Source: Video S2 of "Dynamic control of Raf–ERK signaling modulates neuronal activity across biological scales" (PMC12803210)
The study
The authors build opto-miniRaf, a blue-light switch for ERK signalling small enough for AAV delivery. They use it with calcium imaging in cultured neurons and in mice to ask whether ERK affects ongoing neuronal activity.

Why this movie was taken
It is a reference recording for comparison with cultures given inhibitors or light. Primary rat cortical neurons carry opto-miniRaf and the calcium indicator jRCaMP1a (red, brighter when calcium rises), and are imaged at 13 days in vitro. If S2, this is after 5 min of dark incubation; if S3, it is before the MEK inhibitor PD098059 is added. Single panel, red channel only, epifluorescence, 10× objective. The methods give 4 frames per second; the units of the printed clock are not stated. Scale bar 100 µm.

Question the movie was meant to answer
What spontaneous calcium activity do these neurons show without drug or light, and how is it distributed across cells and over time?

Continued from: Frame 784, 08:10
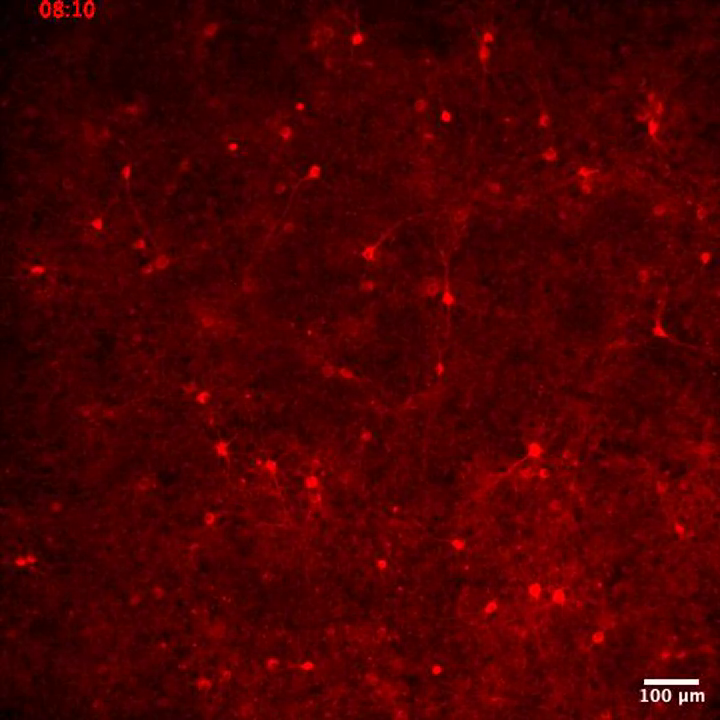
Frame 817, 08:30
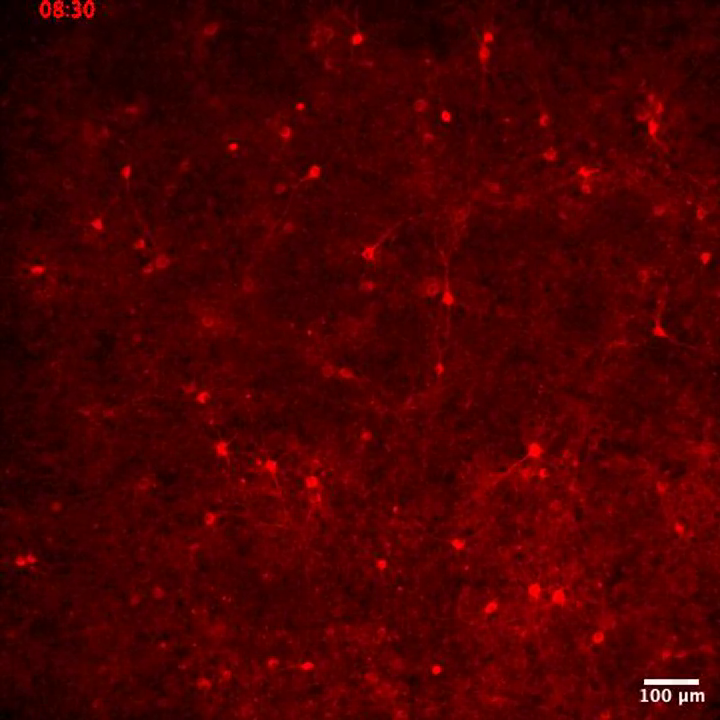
The network ignites again at 08:11, just after the start of this interval, and once more, less strongly, at 08:21. The first burst raises calcium in about three-quarters of the measured cells, including the small neurons beside the large pyramidal-looking cell, the lower group's neuropil and distant participants; the second reaches about half of the cells, in every part of the culture. Both fade within a few units and the network is at rest at 08:30.

The smaller size at 08:21, ten units after a strong burst, could reflect synapses that are not yet refilled or lingering potassium currents, but strong bursts have followed each other at shorter intervals, so variation in how many cells each ignition captures is just as likely.

Some pyramidal-looking neurons and their dendrites are slightly dimmer by 08:30. With the burst calcium cleared, slow bleaching is enough to account for so small a fall.

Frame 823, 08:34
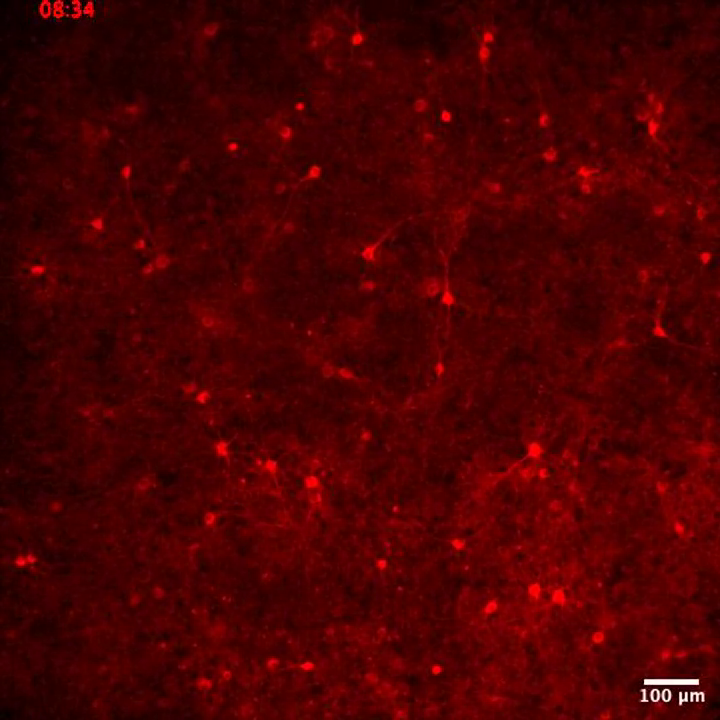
The network fires a modest, culture-wide calcium event and clears most of it within about three clock units. It is still at rest at 08:31. By 08:32 calcium has risen in about a third of the measured cells: the small neurons beside the large pyramidal-looking cell, fainter somata below them and toward the culture's edge, and the surrounding neuropil. Distant pyramidal-looking cells also brighten slightly, their dendrites standing out more. By 08:34 these cells are close to rest, though a few dendrites remain marginally clearer, perhaps from residual calcium.

The familiar members join, but more weakly than at 04:47 or 06:45. Fewer spikes per cell or inhibition curbing the recurrent excitation could explain that; so could a peak missed on either side of 08:32. The last events were about ten units before, at 08:21, and twenty before, at 08:11, and the network has fired strong bursts after shorter waits, so incomplete recovery is not an obvious explanation for the small size.

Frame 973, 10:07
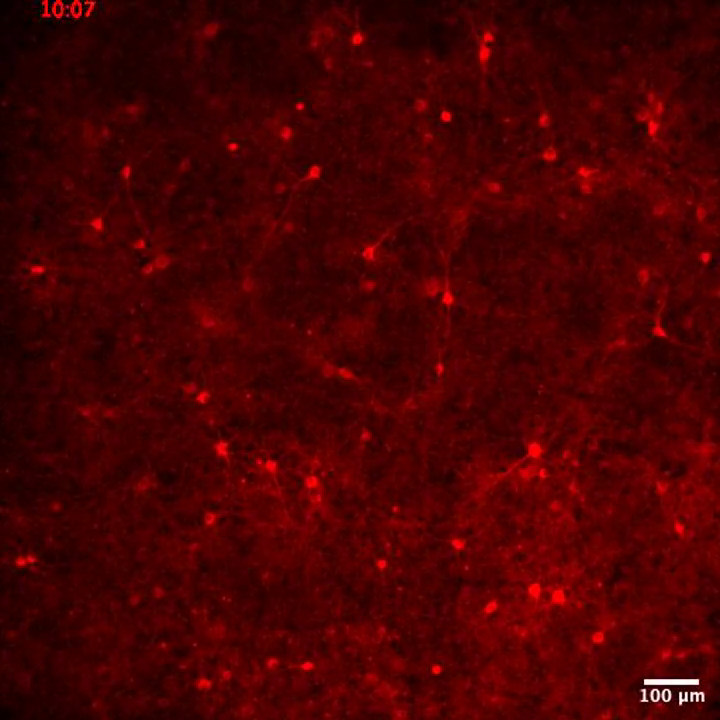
The network continues to burst from 08:34 to 10:07. Clear culture-wide events come at 09:00, 09:11, 09:32 and 09:47, with smaller ones at 08:40, 09:27, 09:39 and 09:54. The strongest, at 09:11 and 09:32, recruit about two-thirds to three-quarters of the measured cells, including the small neurons beside the large pyramidal-looking cell. All are smaller than the greatest bursts earlier in the recording.

The 08:40 event is uneven: about half of the cells on the side of the culture away from the large pyramidal-looking neuron rise, but only about a quarter of those on its own side, and its small neighbours hardly take part. An ignition can thus stay partly regional, perhaps because inhibition or weak coupling stops it from spreading. Around 09:13, just after a network burst has faded, one soma in the upper-edge cluster brightens alone, as it did near 06:40.

At 10:07 the culture is near rest. Slight dimming of faint somata and neuropil since 08:34 fits bleaching rather than calcium clearing.

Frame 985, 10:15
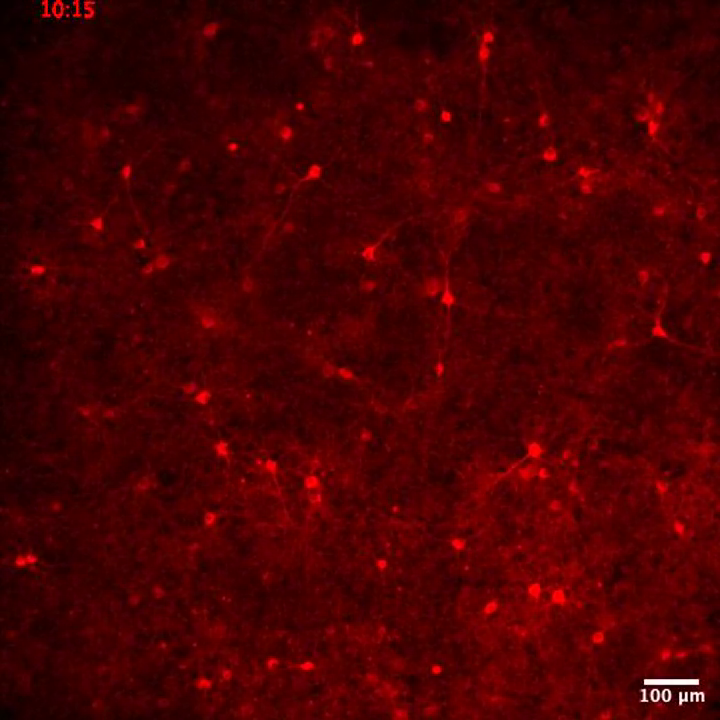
The network ignites from rest in another strong culture-wide burst, after several clock units of quiet. Somata and neuropil stay low through 10:12. By 10:14 calcium is up in about 80% of the measured cells: the small neurons beside the large pyramidal-looking cell, fainter somata and neuropil of the lower group, and distant pyramidal-looking cells whose dendrites sharpen. By 10:15 more than half of the rise has faded, though some dendrites and somata remain above their 10:12 level, still clearing calcium.

The same members join. The small neurons stay below the brightness of their large neighbour, unlike at 04:47 and 06:45, but much of that difference is a dimmer starting level after ten minutes of clock time, probably from bleaching: relative to rest, most of them rise nearly as much as they did then. The wiring that recruits them is therefore still effective, and the mean rise, about 8.5%, matches typical strong bursts earlier in the recording.

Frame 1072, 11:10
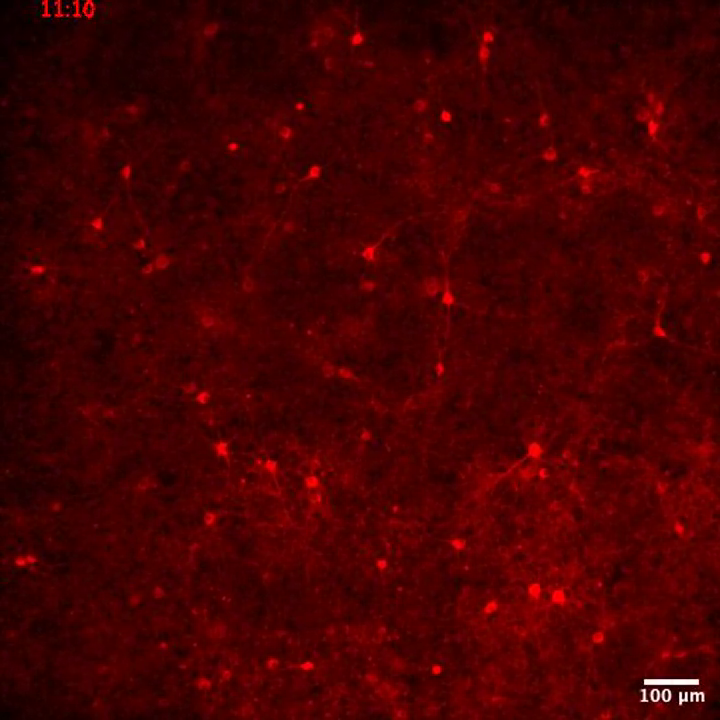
The network first finishes clearing the 10:14 burst, passes through a run of small ignitions, and then fires one of the strongest bursts of the recording so far. By 10:24 the small neurons beside the large pyramidal-looking cell, the faint soma below them and distant participants are dimmer. Weak to moderate rises follow at 10:25, 10:34 and 10:51, and a larger one at 10:57. The 10:51 rise brings in about a third of the measured cells, including those small neurons, the lower group's neuropil and distant cells, so it is a weak culture-wide event rather than local firing.

At 11:02 calcium rises in almost nine-tenths of the cells, with mean fluorescence up by 12.5%. Nearly fifty units without a strong burst precede it, as if excitability had built up, but bursts as large have followed short waits, so this may be chance. By 11:10 somata, dendrites and neuropil are at rest again. They are dimmer than at 10:15 because that burst was then still decaying.

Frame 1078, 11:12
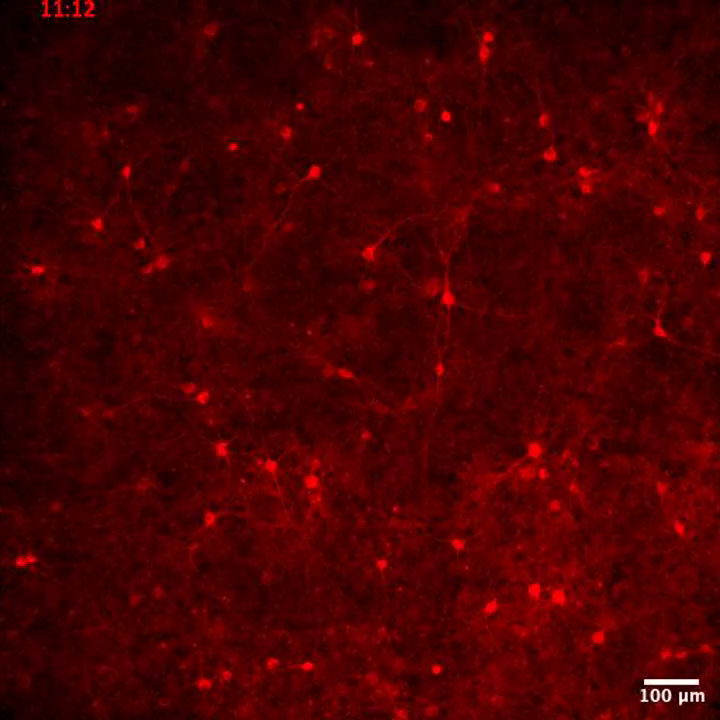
The network ignites again in a strong culture-wide burst and is already clearing it within about two clock units. Calcium is low at 11:10. By 11:11 the nearest small neuron beside the large pyramidal-looking cell has gone from faint to nearly as bright as it, several dim somata below appear, and the neuropil rises around them. Far across the culture, pyramidal-looking cells brighten along their long dendrites and branches, so synaptic input, back-propagating spikes or both are probably loading dendrites as well as somata.

By 11:12 the neuropil and that small neuron have fallen most of the way back, while a soma below them and some distant dendrites stay above their 11:10 level, still clearing calcium.

This burst is as large as the one at 11:02, about 12% of mean fluorescence, and recruits the same nine-tenths of the cells. Nine units are therefore enough for synapses and excitability to recover from one of the strongest bursts. The compact somata again barely change, at the ceiling of the display.

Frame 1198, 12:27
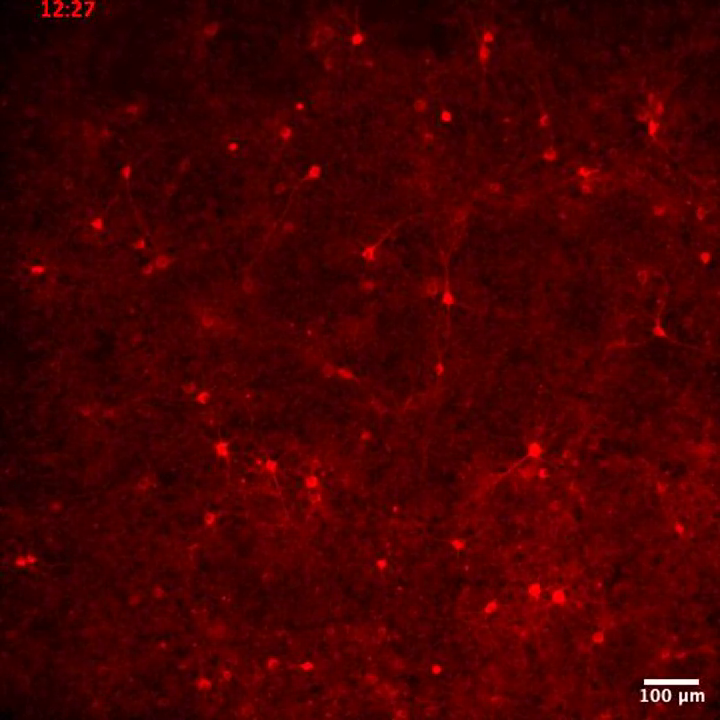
The network finishes clearing the 11:11 burst, continues with smaller culture-wide events, and ends in a clearer burst. By 11:25 the small neurons beside the large pyramidal-looking cell and the neuropil around them are dimmer. Moderate rises follow at 11:30, 11:44, 11:54 and 12:06, each in roughly 40 to 50% of the measured cells, then larger ones at 12:19 and 12:26; the last reaches three-quarters of the cells, including those small neurons, and has nearly faded by 12:27. So ignition continues to the end, though none of these events approaches the 11:02 or 11:11 bursts. Weaker recruitment after that strong pair could reflect slow recovery, a shift toward inhibition or chance.

By 12:27 many resting somata and long dendrites across the culture are dimmer than at 11:12, partly because a burst was still decaying then and partly because the whole field has been fading slowly, as bleaching would cause. Compact somata look steady mainly because they are at the display ceiling.

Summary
These cortical neurons form a recurrent synaptic network that rests at low calcium and ignites about every ten clock units, irregularly, throughout the recording. Fast excitation probably recruits distant cells together, within one clock unit. Calcium enters somata and dendrites, pumps and exchangers remove it, and jRCaMP1a loses about 60% of its rise in the next 1.25 units and nearly all by 2.5.

Mean fluorescence rose by at least 3% about 65 times, and by at least 5% in 39 of these. The strongest bursts were at 01:50 (18%), 11:02, 03:50, 11:11 and 01:00 (each about 12%). Clear bursts typically included about three-quarters of the measured cells, and weaker ones about 40%, in all parts of the culture. Many of the same neurons joined every time. There was no long pause: the longest gap between rises of 3% was 35 units, 05:05 to 05:40, and smaller rises occurred within it.

Resting fluorescence fell by nearly a fifth, by similar fractions across the field. This is mainly bleaching: the companion recording of this field, with few bursts, faded as much.

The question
Without drug or light stimulation, the neurons show frequent, synchronized calcium bursts spread across the whole field, with variable size and spacing. The count was 26, 20 and 19 rises in the first, middle and last third, with a median interval of 9 units, and mean size declined slightly. If the clock is in seconds, this matches the 10 to 20 s reported in similar cultures (PMC3866384). At 4 frames per second a unit would be only 0.4 s; indicator decay does not decide between them. Participation is uneven: small neurons beside the large pyramidal-looking cell rise by 20 to 50%, while a few somata stay flat.

The movie answers the question well for burst timing and distribution, but single spikes and the starting point of each burst are not resolved. The field is the same as in the movie labelled after PD098059, so this is most likely Movie S3, before the inhibitor. In that companion only about five rises reached 3%. That fits suppression by MEK inhibition, but one field cannot exclude drift: in another culture, rises of this size fell from 47 to 25 across dark incubation without drug.

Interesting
1. Some neurons fire outside network bursts. One soma in the upper-edge cluster brightened by about a third near 06:40 and 09:13 with the culture at rest, and the 08:40 event stayed partly regional. The calcium rises are fairly sure; whether local inhibition confines them is a guess. Faster imaging with patch recording, then mild GABA-A block, would test it.

2. Burst size does not depend on the preceding interval. Strong bursts followed each other after nine units (11:02/11:11; 02:01/02:10/02:19), and across all rises there was no correlation. Synaptic recovery may set a minimum wait without setting burst size. Confidence is moderate, since peaks between examined frames may be underestimated. Paired stimulation at set delays would test it.

3. Several somata do not seem to join. For the brightest, including the large pyramidal-looking cell, the display ceiling hides any rise. A few dimmer, unclipped somata rise by only 2 to 3% on average while neighbours rise by tens of percent, so they are true non-responders: silent, inhibited, unhealthy or not neurons. Raw unclipped data, a viability dye and post-hoc GABAergic, glial and neuronal markers could separate these.

